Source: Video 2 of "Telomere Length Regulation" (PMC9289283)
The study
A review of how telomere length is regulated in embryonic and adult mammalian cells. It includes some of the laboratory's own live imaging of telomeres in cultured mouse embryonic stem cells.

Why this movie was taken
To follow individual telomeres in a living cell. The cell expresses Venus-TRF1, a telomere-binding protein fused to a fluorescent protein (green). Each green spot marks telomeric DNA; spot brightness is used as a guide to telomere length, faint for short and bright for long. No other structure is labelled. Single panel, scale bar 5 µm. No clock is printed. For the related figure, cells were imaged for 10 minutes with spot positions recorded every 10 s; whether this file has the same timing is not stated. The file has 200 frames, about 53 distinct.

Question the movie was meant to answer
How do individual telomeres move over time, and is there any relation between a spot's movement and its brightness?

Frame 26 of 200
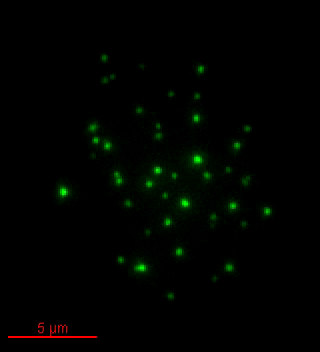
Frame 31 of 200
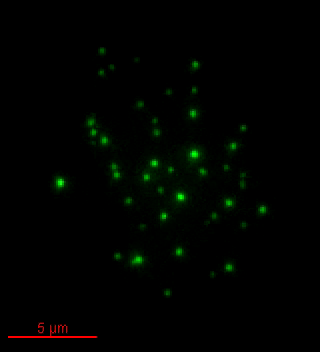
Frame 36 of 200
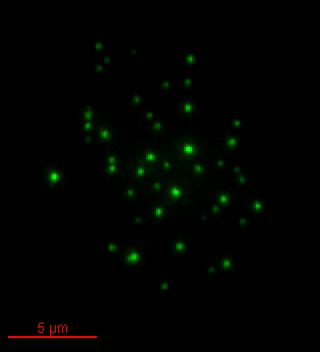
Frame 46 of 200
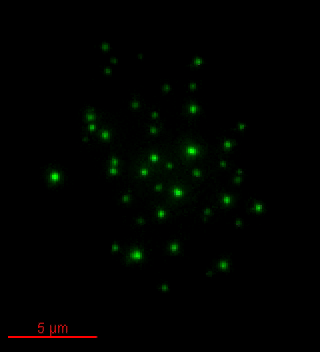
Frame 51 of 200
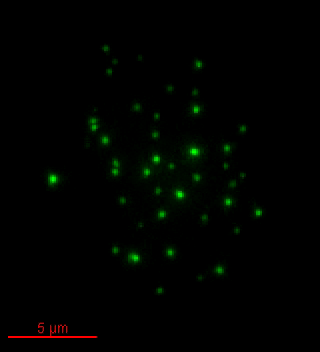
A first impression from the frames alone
The two streams could be upper and lower nuclear layers shearing past each other, not only a rigid roll. Seen: one intermixed set slides left at frames 26 and 46, then right by more than 1 µm relative to the bright set between about frames 126 and 200. Established geometry: in a 2D view, a small rigid roll and a simple shear of the nuclear top over its bottom both displace points in proportion to depth. A good fit with inferred depths therefore does not separate them well. A real roll large enough for this slide should also move the foci farthest from the roll axis up or down by around a micrometre. The outer foci stay compact, though a z-projection would hide this. Inference: actin pulling the upper nucleus while the lower side is held could shear the chromatin, a different mechanical state from free rocking.

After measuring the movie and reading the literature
Telomere streams: tilting nucleus favoured, shear still possible
In the one mouse embryonic stem cell nucleus filmed, two sets of telomeres slide past each other by up to about 1.6 µm as if on opposite faces; a tilt of the whole nucleus is favoured over shear of top against bottom, but the nucleus also deforms and a flat view cannot decide.

What would settle this, z positions over time, cannot be measured here: the file is a flat view, the paper's 3D track movie shows another cell or view with coarse z, and spot sharpness and brightness carry no sign of the predicted z shifts. Everything below concerns one nucleus.

The slide is real. With in-plane turning removed, set A lies 0.4 to 0.5 µm left of set B between frames 26 and 51, relative to frame 1, then moves 1.2 µm right between 126 and 196; the largest excursion is 1.6 µm. Without that correction the early left slide is 0.1 µm or less. One depth value per focus cuts squared error from 128.7 to 40.2 µm². The inferred depths place most foci on two faces and six of eight intermediate ones at the rim, as on a flattened shell (permutation p 0.002). The faces do not twist against each other (0.7° sd). Roll and shear predict all of this equally, so the first reader was right that the streams alone do not separate them.

They differ in one thing: a roll foreshortens the outline, shear does not. Roll fits slightly better, 39.41 against 40.20, and gives a plausible thickness of about 6 µm. Shear simulations with independent residuals reach that gap in 0 of 488, but with residuals correlated across the nucleus in 2.5% of 471. Measured shrinkage follows the roll prediction with slope 0.67 (shear 0, roll 1; p 0.01).

Several results cut against a clean roll. Allowing the nucleus to stretch lowers the error by 7.6, against 1.0 to 2.5 in simulated rigid rolls, so it is not rigid. Its strain, 5 to 6% in range, is larger than the 2% foreshortening sought, and along x it goes the wrong way (r -0.21). Without five rim foci the preference almost vanishes, more than roll simulations predict, and neither half of the movie shows it. I therefore favour mainly tilt plus deformation at about 65%, with mainly shear at 20% and a mixture at 13%.

Cause is untested. The suggested pull by actin over the nucleus is weakened by the reported lack of an apical actin cap in mouse ES cells; microtubules do poke ES nuclei. Whole-nucleus rotation is already known as a confounder of telomere tracking and in meiotic mouse cells. The source paper's mobility section, Figure 3 and supplement do not discuss it. Brighter foci still moved less after the roll fit (rho -0.56, 41 foci). Fine-z 3D tracks would decide: a roll predicts opposite z shifts of about 1.4 and 1.9 µm.

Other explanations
1. Mainly shear of upper over lower nucleus (the finding), with similar deformation: about 20%. For: fits almost as well (40.20 vs 39.41); roll's edge is lost without five rim foci; the nucleus visibly deforms, so some shear is not far-fetched; x strain does not follow the roll prediction. Against: slope 0 has p about 0.01 and the gap p about 0.025. These tests use the same data and are not independent. The proposed actin pull from above is weakened: undifferentiated mouse ES cells are reported to lack the apical actin cap (PMC3344930). Microtubules do touch and poke ES nuclei (PMC8742348), so other pulls remain possible. No cytoskeleton was imaged here.

2. Comparable parts of roll and shear: about 13%. For: slope 0.67 lies between 0 and 1. Against: nothing decisive; null sd 0.3 covers much of the range.

3. Two stiff sheets or two overlapping nuclei: under 2%. SSE 55.8 against 40.2, all 8 mid-depth foci fit worse, six of the 8 at the rim.

4. Drift, independent diffusion or tracking error: under 2%. Translation and in-plane rotation removed, 128.7 to 40.2. Bleaching is present (peak grey 255 to 170) but does not move centroids together.

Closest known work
PMC2585561 (opened), nearest: 4D telomere tracking in human cancer cells. Same: nuclear drift and rotation treated as a confounder, nucleus viewed as an ellipsoid, shorter telomeres move more. Differs: real 3D data over 200 s, rotation negligible, no roll-versus-shear test.
PMC4263375 (opened): mouse spermatocytes; telomere motion superimposed on rotation of the entire nucleus, microtubule dependent. Same: whole-nucleus rotation seen with a TRF1 label. Differs: meiotic cells.
PMC3344930 (opened): actin cap absent in undifferentiated mouse and human ES cells.
PMC8742348 (opened): actin and vimentin affect ES nuclear shape; microtubule comets poke the nucleus; rotation left for further work.
Left as new: only that one mouse ES nucleus shows tilt-like sliding of telomere faces, with a flat-view test that leans to roll.

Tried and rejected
Pure rigid roll as a full account: rejected by the stretch test. Focus cue for z shifts: null. Matching Video_3 to this cell: failed. Recovering z from its rotating half: ambiguous. Halves of the movie: low power. Variance share as proof of coherence: not beyond null. Layer offsets from all spots: distorted by late entries, redone. A first robustness script gave no output, rerun in parts.

